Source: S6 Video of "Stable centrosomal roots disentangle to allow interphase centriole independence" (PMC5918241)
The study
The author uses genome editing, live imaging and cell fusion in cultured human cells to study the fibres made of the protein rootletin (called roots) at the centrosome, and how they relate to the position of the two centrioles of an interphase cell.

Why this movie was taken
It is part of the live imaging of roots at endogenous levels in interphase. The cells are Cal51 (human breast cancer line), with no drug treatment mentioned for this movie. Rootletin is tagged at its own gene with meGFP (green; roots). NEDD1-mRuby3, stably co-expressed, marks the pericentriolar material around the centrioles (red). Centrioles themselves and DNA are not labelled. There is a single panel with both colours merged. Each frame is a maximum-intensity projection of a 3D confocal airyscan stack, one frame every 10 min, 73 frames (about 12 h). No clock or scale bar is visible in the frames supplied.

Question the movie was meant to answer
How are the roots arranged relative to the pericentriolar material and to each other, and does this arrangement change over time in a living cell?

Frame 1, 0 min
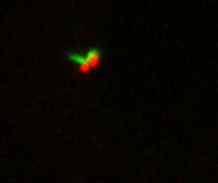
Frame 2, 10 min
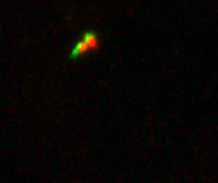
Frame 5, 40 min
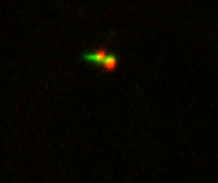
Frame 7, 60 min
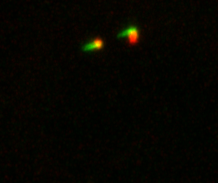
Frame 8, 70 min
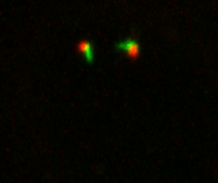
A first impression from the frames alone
One root keeps its free end toward the same side of the cell for about 10 h. Seen: despite large swings, this root's free end lies within roughly the same half-circle of directions in nearly every displayed frame from 0 to 630 min, with brief departures at 70 and around 180 min. This holds while the NEDD1 axis turns by about 70 degrees (290-380 min) and the foci nearly exchange positions (470-500 min). After the tight pairing at 640-680 min, roots point to the other side at 690-720 min, though identity is uncertain there. Inference: something outside the pair, such as the nuclear envelope, a microtubule bundle or actin, may bias root direction, and tight engagement may reset it. A slow random walk in angle in one cell could look the same.

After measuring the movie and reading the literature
One centrosome fibre holds its direction for hours
In one living cell, one fibre on a centriole kept its free end toward the same side for most of 10.5 hours, mainly because its swings were undone in the first six hours, and then swung away to the other side; what restrained it is unknown.

A root is a rootletin fibre fixed at one end to a centriole. The first reader noticed that one root kept its free end toward the left for about 10 h. I traced it in every frame; hand and automatic angles agree to a median of 3 degrees. The observation holds for this one root in this one cell: in 63 of the first 64 frames it lies in the half circle around its mean direction. Its smaller NEDD1 focus can be followed through the tight pairing at 640-690 min, so the later swing belongs to the same root.

The cause is untested: there is no drug, no labelled nucleus and no depth.

The root does not simply follow the centriole pair. It is steadier in the image (R 0.79) than relative to the line joining the foci (R 0.43), and that line turns widely. Between 290 and 380 min the line turned by 72 degrees while the root hardly moved.

The heading drifts: left for most of the first 6 h, upward from 390 to 490 min, left again, then through downward to the right. Over the first 64 frames swings are partly undone within 20-40 min, more than a memoryless walk would give (variance ratio 0.52, P 0.007), and dropping doubtful frames does not change this. But the evidence comes from the first half. Frames 37-73 alone are indistinguishable from a random walk (P 0.42-0.50), and the whole movie is marginal. A slowly turning centriole with a quickly wobbling root also gives the alignment easily (P 0.57). So a restraint on short times is likely early on; an outside anchor that sets the heading is not shown.

Nor is a reset by pairing. The partner root pointed up and right from about 500 min and stayed near there; only this root swung, over several frames. Faint background hints at cytoplasm up and left, but the root left that side while the background stayed.

The other two movies opened do not settle it. S7 has a persistent green-red offset that an unknown colour shift could produce, and no steady arm. S2 shows no bearing to the nucleus but barely resolves roots.

The source paper reports that roots pivot and take varied orientations, and displays the opening of this movie. Its figures that I opened plot no direction over time. The author's 2022 paper describes mobile, independent rootlets. What is left as new is the time course of one root, a weak lead. Angles in 3D relative to a labelled nucleus, in many cells and at shorter intervals, would decide.

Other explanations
1. Slow unbiased rotation plus quick wobble, without an outside heading (a form of the best explanation; about 50% of the total). A walk of 10.6 deg per frame plus frame noise gives the alignment easily (P 0.57). Not excluded.
2. Plain rotational random walk with the observed steps (about 20%). Disfavoured for frames 1-64 but fits frames 37-73. In 3D it depends on step: P 0.20 at 15 deg (projected step SD 21), 0.05 at 20 (30), 0.011 at 25 (35, nearest the observed 34).
3. Outside anchor holding a fixed heading (about 10%). For: root 1 is steadier in the image than relative to its partner; faint background suggests cytoplasm up and left and a dim area, perhaps the nucleus, below right. Against: the heading drifts; in frames 43-48 root 1 is at 103 deg with the bright area at 170, and in frames 67-73 at 291 with the bright area at 181. Contrast is only 1-3 grey levels.
4. Root held by its partner: not supported.
5. Reset of both roots by tight pairing (about 5%): root 2 is at about 55 deg in frames 51-64 and 37 deg in 65-73; only root 1 changed, over several frames.
6. Whole-cell or stage rotation (about 5%): steps of the two roots do not correlate (r -0.12, 33 steps, root 2 measure crude).

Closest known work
Nearest opened: PMC9595518 (same author, 2022). Same: rootlets are mobile during centriole movement, in contact or moving independently, with cNap1 at the proximal ends, in many orientations. Left as new: only the time course of one root's direction, with partial return in 20-40 min and a heading lasting hours; not found in the passages read.
PMC5918241 (source, opened): pivoting stated, persistence not.
PMC4441491 (opened): microtubules and the linker both keep centrosomes close; concerns spacing, not root direction, in the passages read.
PMC9018822 (abstract only): actin nucleated at the distal tip of ciliary rootlets in multiciliated cells; a precedent for an anchored free end, other cell type.
PMC11623930 (abstract only): rootlet protrusions contact intracellular membranes, mouse retina.
PMC7105448 (abstract only): stochastic actomyosin-driven motion of basal bodies; not roots.

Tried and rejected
Measurements against or undecided:
- Second half of the movie alone: no departure from a random walk.
- Whole movie: marginal, P 0.02-0.11 across measures.
- Slow walk plus noise fits (P 0.57).
- S7 as a repeat: offset R 0.79; the shift fitted in S6 (0.4, -1.6 px, SE 0.5-0.6) leaves R 0.79, but removing the whole mean offset gives 0.03. Longest-arm direction R 0.09.
- S2: image-frame R 0.30, relative to nucleus R 0.11, n = 63, no positive control.
- Background bearings were unstable between blocks (84-206 deg) and are not proof of a nucleus.
- Root 2 lines are contaminated by root 1 when they overlap; used only as block means.
- Root 1 along direction of travel: mean cosine -0.03.

